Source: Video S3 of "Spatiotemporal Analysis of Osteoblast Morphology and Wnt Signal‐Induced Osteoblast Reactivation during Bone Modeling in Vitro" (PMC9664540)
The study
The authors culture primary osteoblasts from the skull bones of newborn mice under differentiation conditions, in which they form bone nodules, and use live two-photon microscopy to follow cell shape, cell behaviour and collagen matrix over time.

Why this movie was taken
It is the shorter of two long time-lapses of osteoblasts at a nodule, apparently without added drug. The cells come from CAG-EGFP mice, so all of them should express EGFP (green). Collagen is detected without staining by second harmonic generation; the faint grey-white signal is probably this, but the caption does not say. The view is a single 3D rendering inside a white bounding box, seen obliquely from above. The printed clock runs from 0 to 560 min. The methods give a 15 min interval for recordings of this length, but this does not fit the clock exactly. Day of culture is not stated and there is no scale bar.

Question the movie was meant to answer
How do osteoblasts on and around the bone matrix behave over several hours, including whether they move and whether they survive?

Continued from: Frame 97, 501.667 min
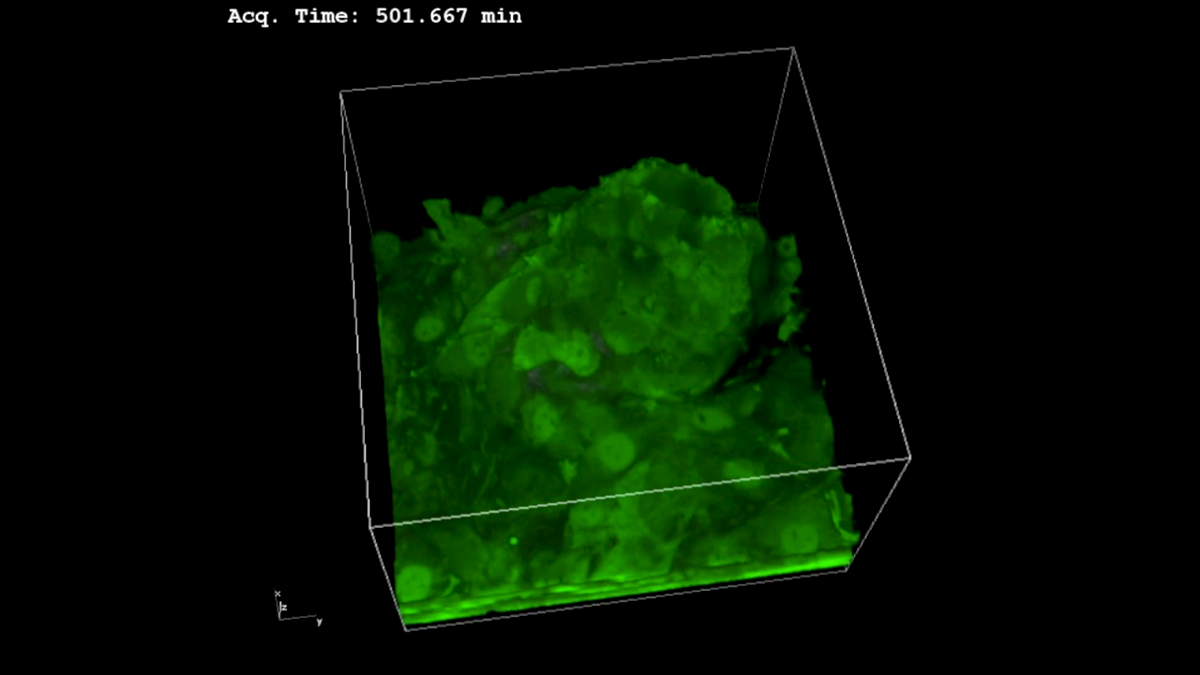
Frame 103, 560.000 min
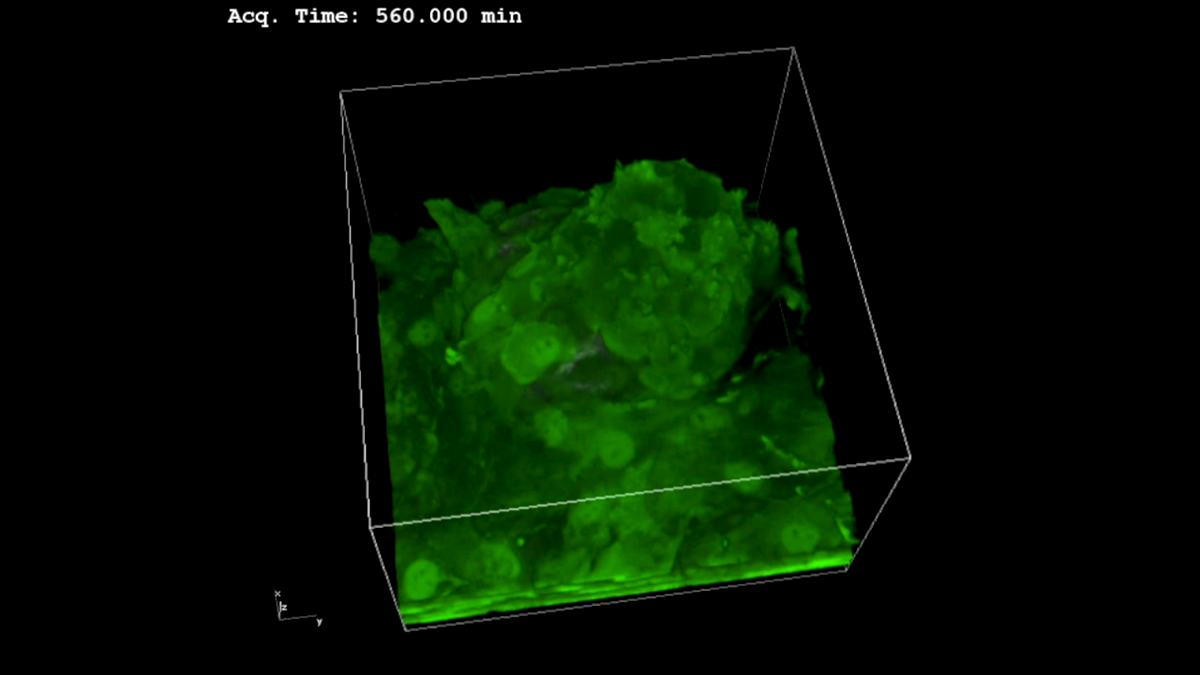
The flank osteoblast now appears to complete a short crawl. The lobe it had sent out away from the crest enlarges while the original half narrows to a tail and is gone by the end, leaving one rounded body with a spotted nucleus where the lobe had been. Protrusion, nuclear translocation and rear retraction explain this well and strengthen migration over division, though a neighbour replacing a lost half cannot be fully excluded. Collagen-like signal appears more clearly on the vacated ground, again suggesting uncovering rather than rapid deposition.

On the crest, the bumpy cover turns ragged: a peaked, ruffled cell rises, then gives way to a lower, jagged one, with buds on the nodule's face. The cleft cells at the sheet edge thin further, probably retracting. The opposite-edge nucleus no longer advances and shifts slightly back, so that migration was not persistent.

A knobbly EGFP-bright body appears beside the mound as the spiky one at the foot disappears. Either could be debris, but over 560 min no osteoblast is clearly seen dying.

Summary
Osteoblasts cover a nodule of cells and collagenous matrix. In such cultures they secrete and mineralise type I collagen, though this movie shows no clear deposition. EGFP reports cell shape and retention of cytoplasm. Crest cells roughen and smooth individually, with smooth and budded cells side by side in most views: one spiky cell at 0 min is smooth by 93 min, while others stay knobbly, and the crest is ragged at 560 min. Actomyosin activity and non-lethal blebbing probably drive this.

At the foot, one nucleus moves more than two of its own diameters along the base by 93 min, then turns back after 152 min. The outermost nucleus leaves the mound between about 175 and 315 min, when it reaches the border of the imaged volume. On the flank, a cell rounds by 257 min, elongates and rounds again by 338 min, sends out a lobe around 502 min and by 560 min lies where the lobe had been, consistent with a short crawl. Below it, a spotted nucleus travels toward the foot from 338 to 560 min. Collagen-like patches are exposed and covered as cell edges move. The mound grows taller and a gap opens beside its base.

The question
The movie answers this partly. Osteoblasts around the nodule move individually and in different directions: compare the foot nuclei at 0, 93, 210 and 257 min, and the sheet-edge nucleus advancing from about 362 to 502 min. On the matrix many cells change shape in place, but at least two on the flank probably crawl after 338 min. In other mouse calvarial cultures, cells in and around unmineralised nodules are motile and slow as the nodule mineralises (PMC6759523). The surface is renewed only every 23–35 min and there is no scale bar, so speeds and the moving fraction cannot be given.

Many cells keep EGFP to 560 min, and the flank cell survives repeated rounding. No death is clearly seen, but one foot cell becomes irregular beside the mound and cannot be recognised after about 420 min, others vanish, and bright bodies come and go. Some of these bodies are contracted cell edges; others could be fragments. Without a death marker, survival of every cell is unproven, and buried cells are hidden.

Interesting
The crest rises from about 150 min and the sheet parts from the nodule's base, as a hole by 338 min and a long cleft by 420 min. The far sheet margin and most foot nuclei hold their height, so drift of the whole view is unlikely, although the nodule could be tilting as it comes free. Contractile cells may be compacting the nodule and pulling it off the sheet; a taut strand along its flank margin at 362 min fits this. I am fairly sure of the rise and gap, less sure of the cause. Myosin inhibition and fiducial beads would test it.

Crest buds come and go. In the study's short recordings (Videos S1 and S2), osteoblasts extend and retract buds within seconds, so the changes here undersample a fast process and have no measurable period. Whether they serve the cells or reflect sublethal stress, perhaps from imaging, is open. A membrane and F-actin reporter, a death dye and lower laser dose would separate these.

Collagen-like patches beside the flank cell grow to 257 min, are almost hidden at 420 min and are largest by 560 min, where the cell vacated the ground. Surface cells may intermittently uncover matrix, altering access for secretion or signalling. I am moderately sure that covering explains this; the signal's identity is unconfirmed. Separate second harmonic imaging with a labelled collagen reporter would distinguish covering from deposition or degradation.

